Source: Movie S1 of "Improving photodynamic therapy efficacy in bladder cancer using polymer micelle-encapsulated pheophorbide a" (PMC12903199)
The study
The authors test photodynamic therapy on human bladder cancer cells, using the light-activated compound pheophorbide a either free or packed in polymer micelles. They use two cell lines, T24 (from a grade 3 tumour) and SW780 (from a grade 1 tumour), as flat cultures, spheroids and engineered tissue.

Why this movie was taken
It belongs to the scratch-wound assay on untreated monolayers. The file has no descriptive caption; from file order and text it is most probably T24, with SW780 in the companion movie. Cells were serum-starved overnight to limit proliferation, then a straight scratch (nominally 750 µm wide) was made with a WoundMaker tool and detached cells were washed off. Phase contrast, no fluorescent marker, 10x, IncuCyte S3; one image per hour for 24 h, clock printed in the frame. Single panel; scale bar 600 µm; printed field 1.46 x 1.97 mm, so the vertical scale may differ from the horizontal. The red lines are not explained; they probably mark the initial wound edges.

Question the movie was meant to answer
How do untreated cells at and behind the wound edges behave over 24 h, and does the cell-free gap change?

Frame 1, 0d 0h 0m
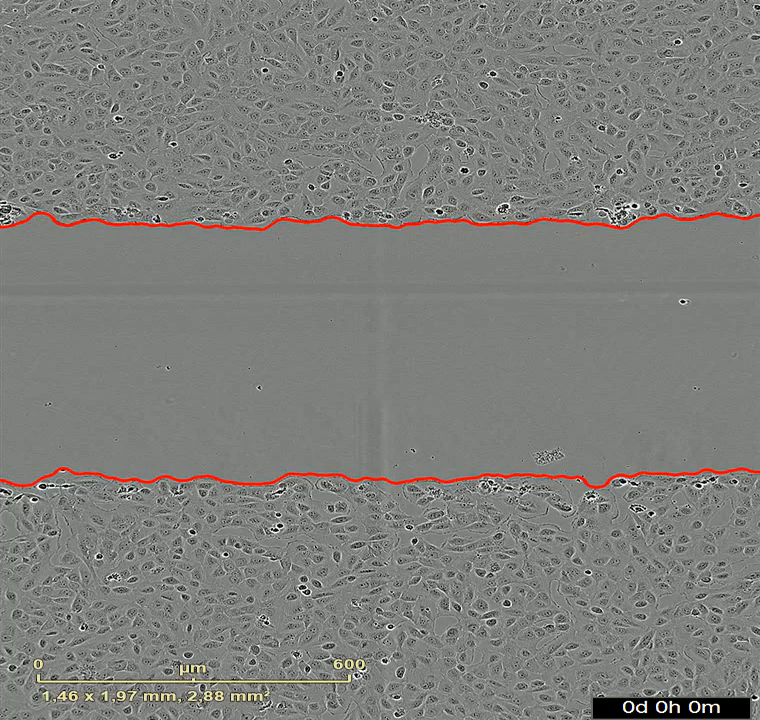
These are human bladder carcinoma cells, probably T24, growing as a flat sheet on plastic and cut with a straight scratch. T24 carries mutant HRAS and, in other work, has little E-cadherin, so its cells tend to hold together loosely. When neighbours are lost, cells like these are freed from contact inhibition. Rac and Arp2/3 drive actin into lamellipodia at the free edge, integrins grip the substrate, and myosin pulls the cell body forward. Rows behind may follow as space opens. Overnight starvation should limit the contribution of division, so the assay asks mainly how far untreated cells migrate.

At time zero the sheet is wounded but has not yet invaded. Both fronts lie along the marked edges, and the gap holds only specks and a granular clump, probably wound debris. Using the printed field height, it spans about 700 µm, near the nominal scratch. Behind the fronts, polygonal to spindle-shaped cells are crowded but not tightly sealed, with small bare spaces between them. Some cells near the lower edge already have thin, curved margins, so they can spread, though not yet into the wound. Bright granular clusters along both edges are probably cells damaged by the tool; scattered round, bright cells could be dividing, dying or loosely attached.

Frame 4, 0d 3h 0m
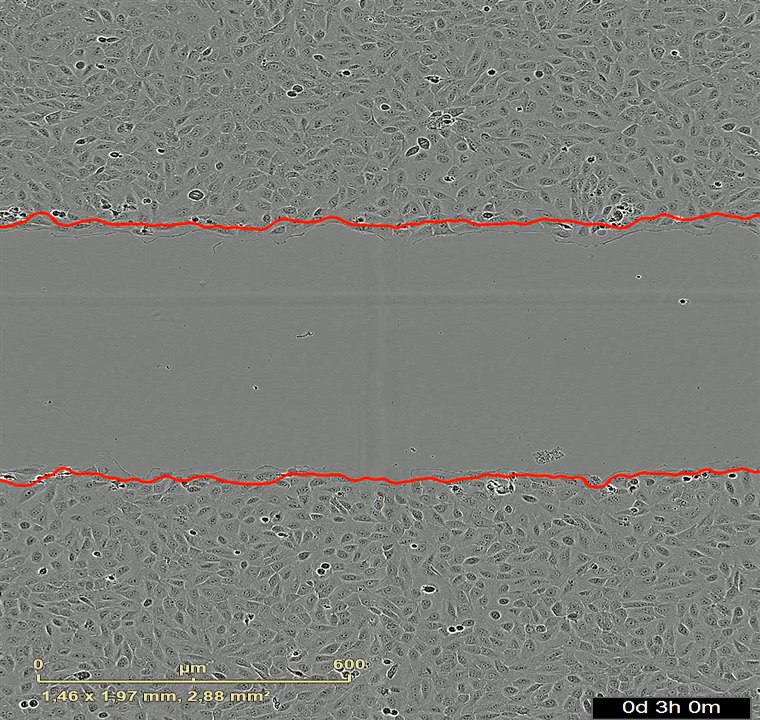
The wounded sheet has moved from spreading to early invasion. In the first hour, cells behind the lower edge spread over most of the small bare spaces among them, while the fronts barely moved. Thin margins then appear past the marked edges by 2 h and reach further by 3 h, on both sides and roughly 20 to 50 µm at most. These flat, broad sheets look like lamellipodia, probably built by Rac-driven actin growth where contact has been lost. Most cell bodies still lie near the line, so protrusion leads and traction has only begun to pull cells forward. The front is nearly even, with neighbours advancing side by side rather than as scattered single cells.

Damaged clusters stay at the edges, and cells push out around them. Paired, round, bright cells well behind the front suggest some division despite starvation, but they are too few and too far back to explain the advance.

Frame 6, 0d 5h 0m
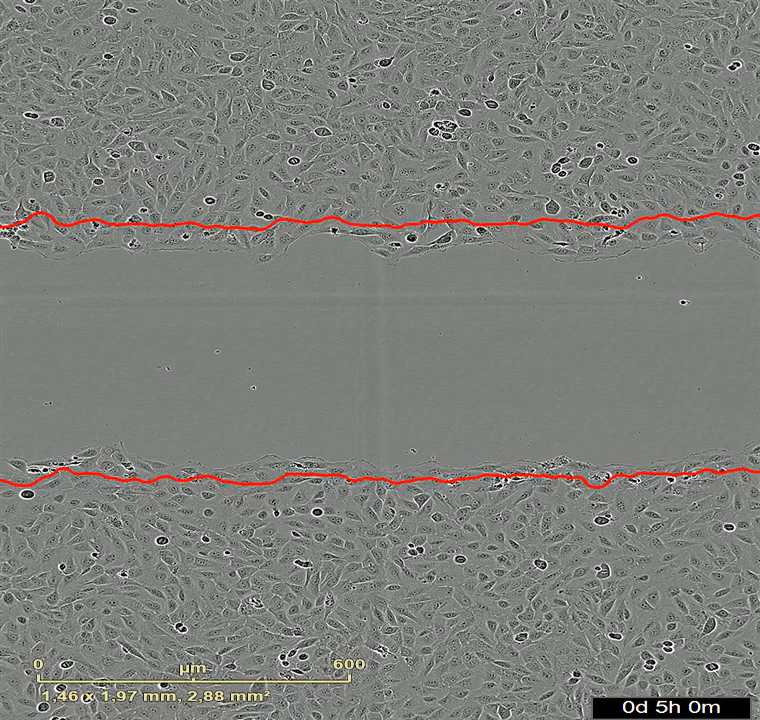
The wounded sheet has moved from protrusion to translocation: cell bodies with visible nuclei now lie past the marked edges, most clearly along the upper front. Integrin grip and myosin contraction are probably pulling cells up behind their lamellipodia, which remain as thin rims ahead of them. The upper front reaches roughly 60 to 110 µm, the lower about 25 to 90 µm, leaving a gap of some 530 to 600 µm. Neighbours still advance as a mostly continuous band, but the upper margin has developed shallow lobes, showing local differences in speed.

The lower front has reached the granular clump, which changes from compact to spread out as cell margins meet it, so debris does not stop them.

Round cells, some paired, are more numerous and probably include mitoses. Some now sit at the upper front, so my earlier view that division is confined far behind it was too strong. Migration still best explains the broad advance.

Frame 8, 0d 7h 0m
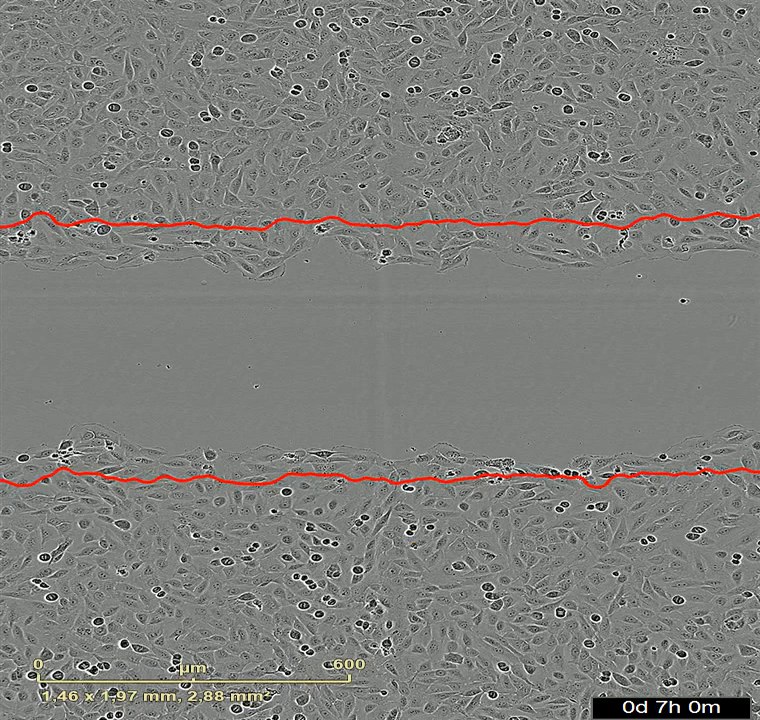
The sheet is now dividing widely while it keeps migrating. Round, refractile cells about double in number throughout both sides, many as tight pairs and some with a dark central bar resembling a metaphase plate, so most are probably mitotic rather than dying. Starvation has therefore not prevented division. Seven hours is short for re-entry from G0, so these cells were probably already late in the cycle, perhaps released together from a delay caused by starvation or handling; mutant HRAS could weaken G1 arrest.

Both fronts advance at about 15 to 20 µm/h on average, with nuclei following in several rows, and the gap narrows to roughly 420 to 540 µm. Lobes and bays deepen. Along a lagging stretch of the lower front, a cell with a plate-like bar at 6 h is followed by small paired cells nearby at 7 h; rounding probably suspends traction there, although damaged cells may contribute. Daughters, still mostly rounded, cover little ground, so migration still explains most of the closure.

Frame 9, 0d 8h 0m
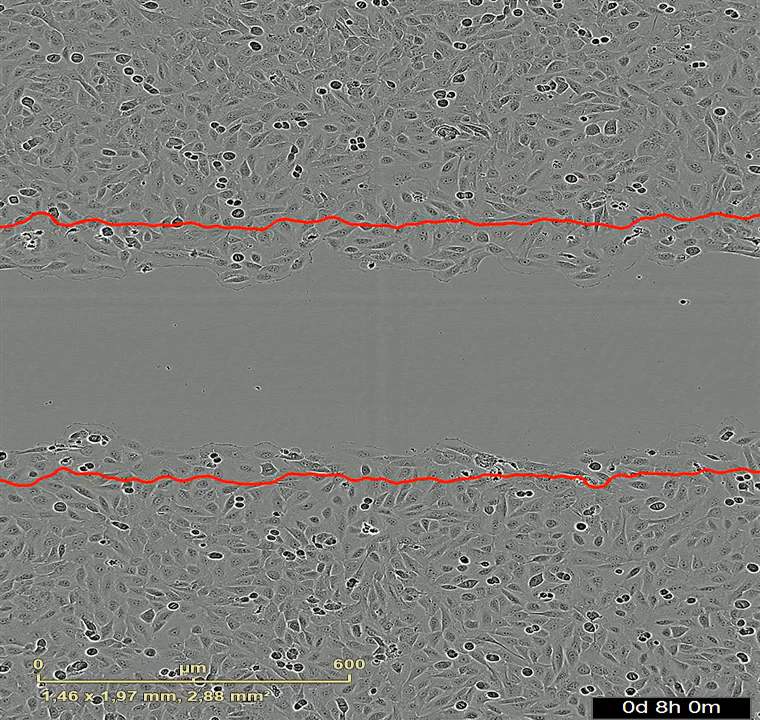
The sheet keeps migrating while individual cells pass quickly through division and return to the motile layer. Several round pairs seen behind the lower front at 7 h are gone and flat cells occupy their places, while new pairs appear where cells were spread. Mitotic rounding and re-adhesion therefore probably take about an hour, and the wave of division continues. In the lagging stretch, small rounded cells have given way to elongated flat ones lying along the edge. This supports daughters regaining integrin grip rather than dying, although that margin has hardly advanced yet.

The upper front gains roughly 20 to 30 µm and the lower about 0 to 20 µm, narrowing the gap to about 420 to 500 µm. Compact, bright cells now sit in two forward lobes of the lower front, so leaders probably divide too; one such lobe stalls. One irregular, fragmented cluster deeper in the lower sheet may be a dying cell.

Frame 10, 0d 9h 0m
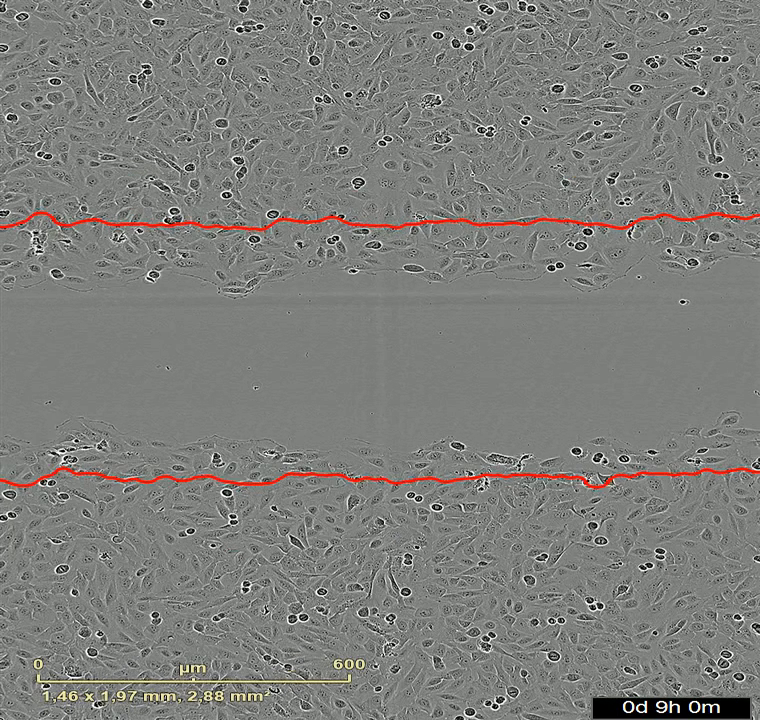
The sheet keeps closing the wound, and the upper front evens out as its lagging cells catch up. Cells in its bays gain roughly 30 to 50 µm, against about 10 to 25 µm at the forward lobes. Intact lateral contacts or tension along the margin could pull these cells forward, but faster spreading into open substrate would look the same. The lower front gains mostly 0 to 30 µm, and the gap is now roughly 350 to 490 µm.

Division briefly takes leaders out of the advance. In the central lower lobe, a bright, compact cell, probably mitotic, now stands where cells were spread, and that margin barely moves. In the two lobes that held compact cells at 8 h, flat cells occupy the tip and the edge has crept on, supporting re-adhesion after division. Behind the fronts, pairs still appear and disappear within the hour, so the mitotic wave continues. The suspected dying cell has gone from its place, perhaps detached.

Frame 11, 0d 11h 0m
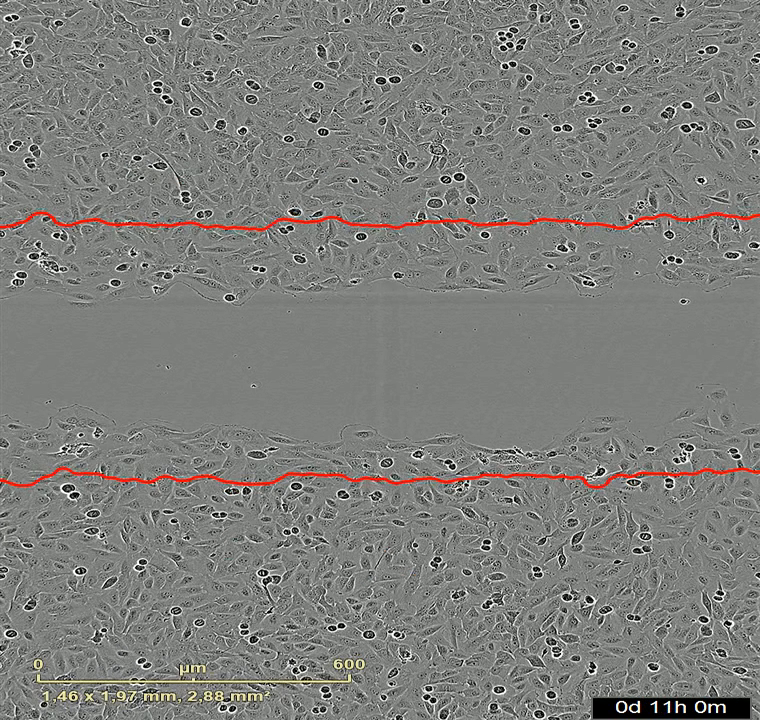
The sheet keeps invading, but its two fronts now behave differently. The upper front holds its average pace, near 20 µm/h, while evening out further: cells in its bays gain up to about 60 µm over the two hours, its forward lobes only 10 to 20 µm. The lower front quickens to nearly the same pace, from about 10 µm/h over the previous two hours, and becomes more uneven. Its leading lobe advances about 70 µm, and its spindle-shaped leaders have bare spaces between them, as expected if weak junctions let the fastest cells pull apart.

The debris-laden stretch of that front gains only about 10 µm. Its cells lie elongated along a concave margin, perhaps under tension between faster neighbours, and damaged cells may slow them. My earlier view that debris does not stop the cells may not hold here.

Beside this stretch, flat cells have replaced a group of round cells and the margin has moved roughly 55 µm, so divided cells probably resume migration. Round cells and new pairs are as common as at any time so far, so the mitotic wave is still high. The gap is about 280 to 440 µm.

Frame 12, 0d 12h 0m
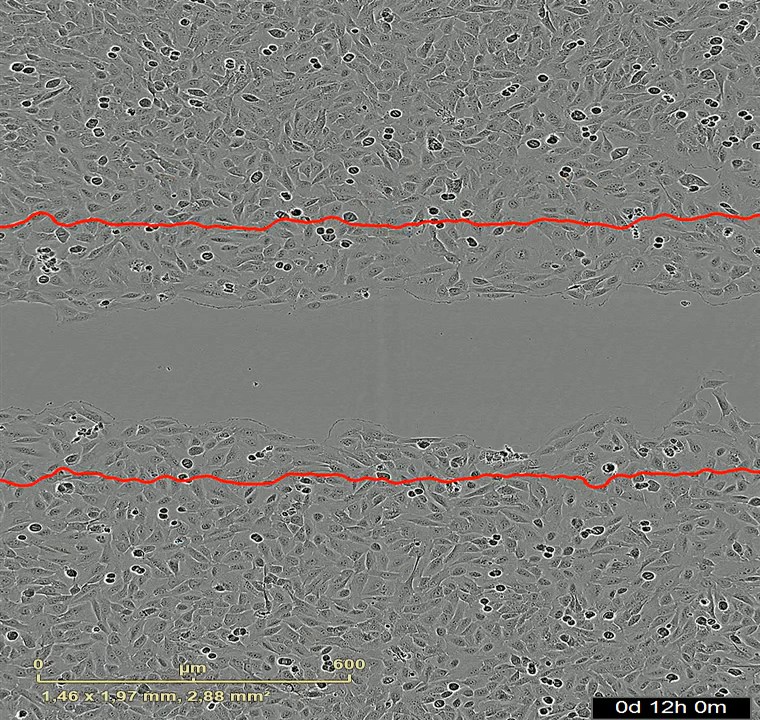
The sheet is still invading, with its lead now passing to local groups of cells. At the tip of the lower front's furthest lobe, the margin gains about 40 µm and the nucleus follows by about 30 µm, so traction keeps pace with protrusion. Its cells stretch into spindles joined by thin processes around a bare space with concave edges. They are loosening yet still attached, probably under actomyosin tension.

The upper front no longer simply evens out, as I had suggested. Its lagging stretch opposite that lobe gains up to 50 to 60 µm, but a new leader group also pushes out about 50 µm at the far end; elsewhere the gain is mostly 10 to 35 µm.

The debris-laden margin barely moves, and its granular material has drawn into a compact clump, probably damaged cells contracting or being swept together. Neighbouring cells align along the slope beside it. Round pairs still turn over, showing division continuing. The gap is roughly 190 to 430 µm.

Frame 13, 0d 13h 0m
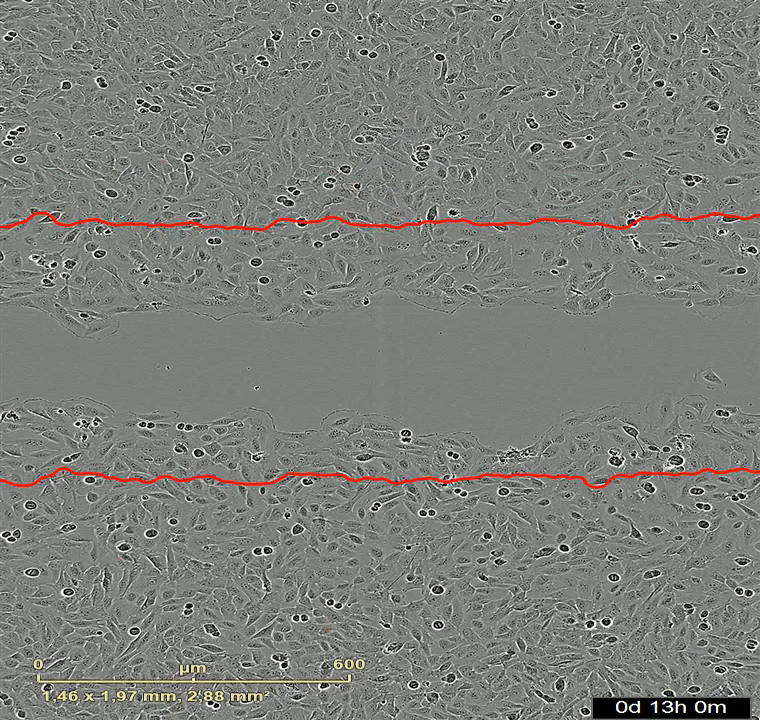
The sheet loses its first leader: the tip cell of the lower front's furthest lobe now stands alone, ringed by bare substrate. Its nucleus moves only about 15 to 20 µm, so the break owes less to a sprint than to loss of its tethers. The spindle cells behind have pulled back or re-spread, and a tight round pair now sits near one stretched neighbour's former place. That neighbour may have rounded for division and released its contacts, although tension on weak junctions could be enough. The freed cell keeps a thin margin around much of its edge, so it is still adherent.

Behind it, cells spread broad lamellipodia into the spaces they had left bare, and one very flat cell fills the adjoining bay, locally advancing the margin by about 100 µm. The upper front gains mostly 25 to 55 µm, while the debris-laden margin gains at most about 20 µm. Division continues. The gap between continuous fronts is roughly 170 to 400 µm.

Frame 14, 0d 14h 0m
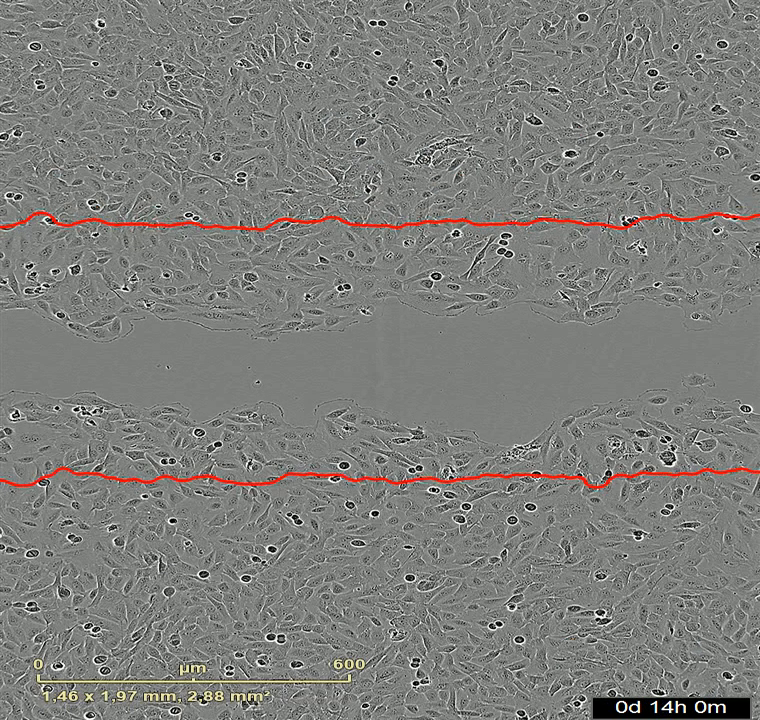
The sheet recaptures, or nearly recaptures, its detached leader, so my "loses its first leader" was too final. Once free, that cell stops advancing: it shifts sideways roughly 25 µm with no clear forward gain, while the lobe behind spreads up to or almost against it. Contact with followers probably helps keep such cells polarised outward; alone, this one may be exploring without a fixed front, although a pause before division is possible.

Elsewhere both fronts creep, mostly 10 to 35 µm. On the lower margin, a tight round pair is replaced by two elongated, still dense cells, further support for daughters regaining grip within an hour. The debris-laden stretch barely moves, but its clump is drawn out along the slope, where a taut spindle cell borders the concave margin, consistent with pulling by faster neighbours.

The mitotic wave is ebbing: away from the wound, round cells have fallen by about 40% since 12 h, most in the upper sheet. This favours a partly synchronised cohort passing through division. Near the slope, a large round cell gives way to a knobbly, granular mass, perhaps blebbing and dying. The gap is roughly 130 to 380 µm, narrowest at the former loner.

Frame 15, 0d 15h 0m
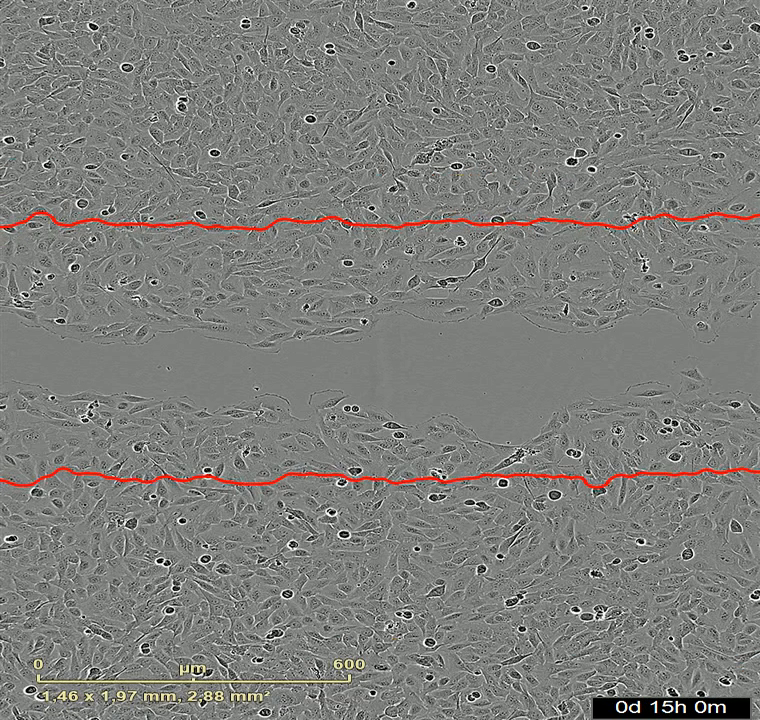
The sheet is close to bridging the wound, and its former loner is advancing again now that it has company. A second cell sits against its rear, and the leader has moved roughly 15 to 20 µm outward, with a faint lamellipodial rim ahead of it. Follower contact has probably suppressed protrusion at the rear and restored outward polarity, although the two could be daughters of a division missed between frames. An upper lobe extends about 35 µm toward them, leaving some 45 µm there without visible contact; the gap elsewhere is roughly 120 to 360 µm.

The debris-laden bay stays pinned while the lobe on its shallower side gains about 40 µm. The bay's margin has become a smooth concave arc, suggesting tension between its faster flanks.

A round pair now sits in a lower leading lobe, so division continues at the front, though round cells remain fewer than at noon of the wave, near 12 h. The knobbly mass behind the slope persists as a ring around dark granules and has been carried about 40 µm outward with its neighbours. It has not split into a pair or flattened, so a dying cell or its remains is likelier than mitotic blebbing.

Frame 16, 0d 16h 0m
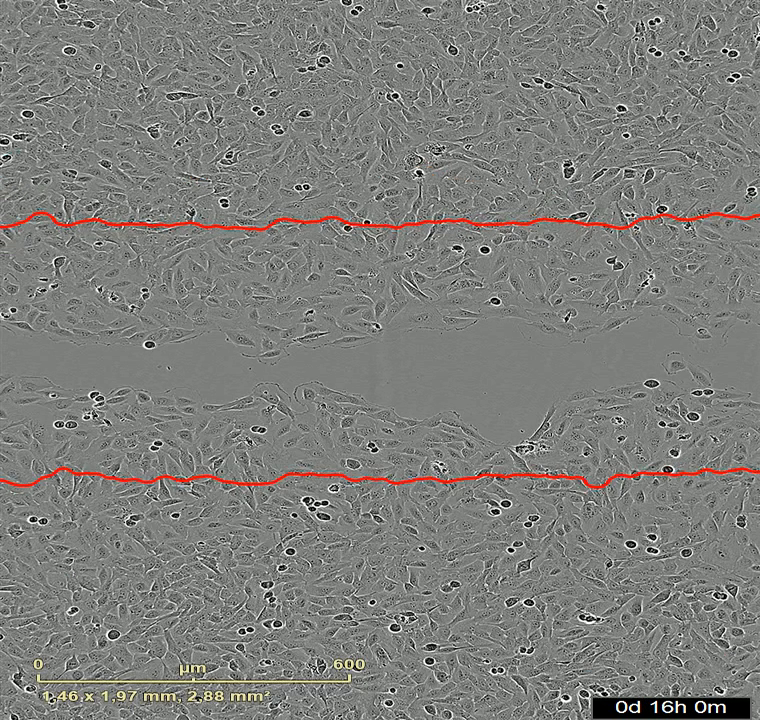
The sheet closes unevenly, and the former loner's advance slows as two cells separate at the lower front's tip. The leader veers about 30 µm along the wound and gains only 15 to 20 µm outward, while its follower moves up beside it. Side-by-side cells may be repelling each other by contact inhibition of locomotion, although daughters drifting apart would look similar. The opposing upper lobe keeps coming: its nucleus moves about 20 µm and a very thin lamellipodium reaches a similar distance further. Because the leader has turned aside, roughly 30 to 35 µm still separates them without visible contact. Elsewhere, two facing lobes each gain about 30 µm, halving their gap to some 60 µm.

Division again removes leaders from traction: just behind the loner, an edge cell with a broad lamellipodium has become compact and bright, probably in mitotic rounding. Another bright, round cell now sits on the upper margin.

The debris-laden bay stays pinned, its smooth arc sharpening into a notch. The clump has become compact again, and a spindle cell lies taut along the slope, pointing outward, so local tension is probably being redistributed without freeing the margin. The remaining gap reaches about 345 µm there.

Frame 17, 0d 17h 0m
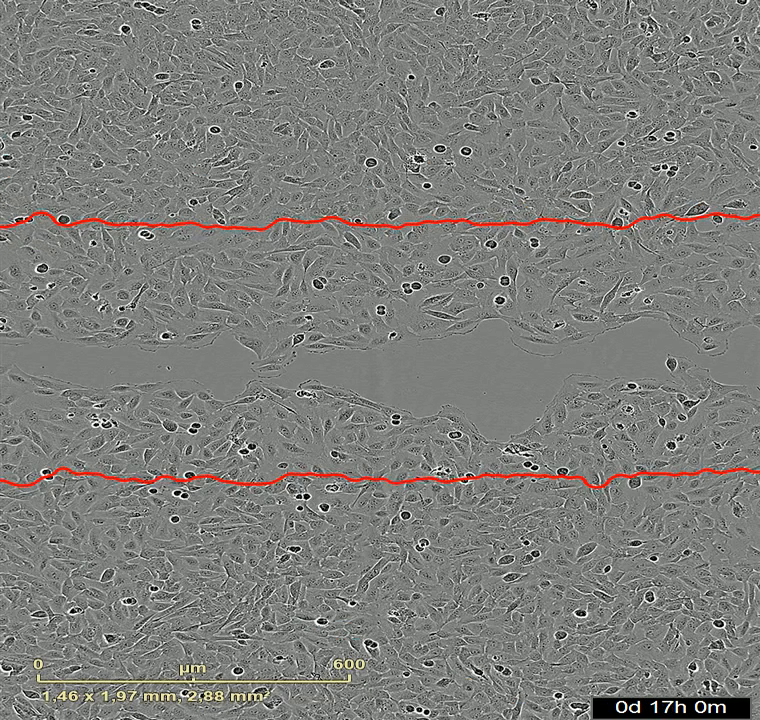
The sheet is close to bridging at two places, while its former loner gives up the lead. That cell has drawn in its thin margin and stands compact and teardrop-shaped, probably entering mitosis or retracting. The cell beside it has flattened and keeps the lobe joined to the sheet. In the upper lobe opposite, the cell body catches up: its nucleus moves about 30 µm, but its leading margin only about 10 µm, leaving about 30 µm between the lobes. Farther along the wound, the other facing lobes are only some 20 to 25 µm apart, without clear contact.

The debris-laden bay is loosening, so "pinned" no longer fits. The taut spindle on its slope is replaced by flat cells with broad lamellipodia, the adjoining shoulder gains about 45 to 55 µm, and the notch opens into a rounded arc. Its floor gains only about 15 µm. Re-spreading has probably relieved local tension.

The upper front grows uneven again: one lobe extends a broad lamellipodium by about 35 µm, while the neighbouring bay stalls. Round cells and pairs clustered behind that bay, probably dividing, may weaken its traction. The widest gap is about 330 µm.

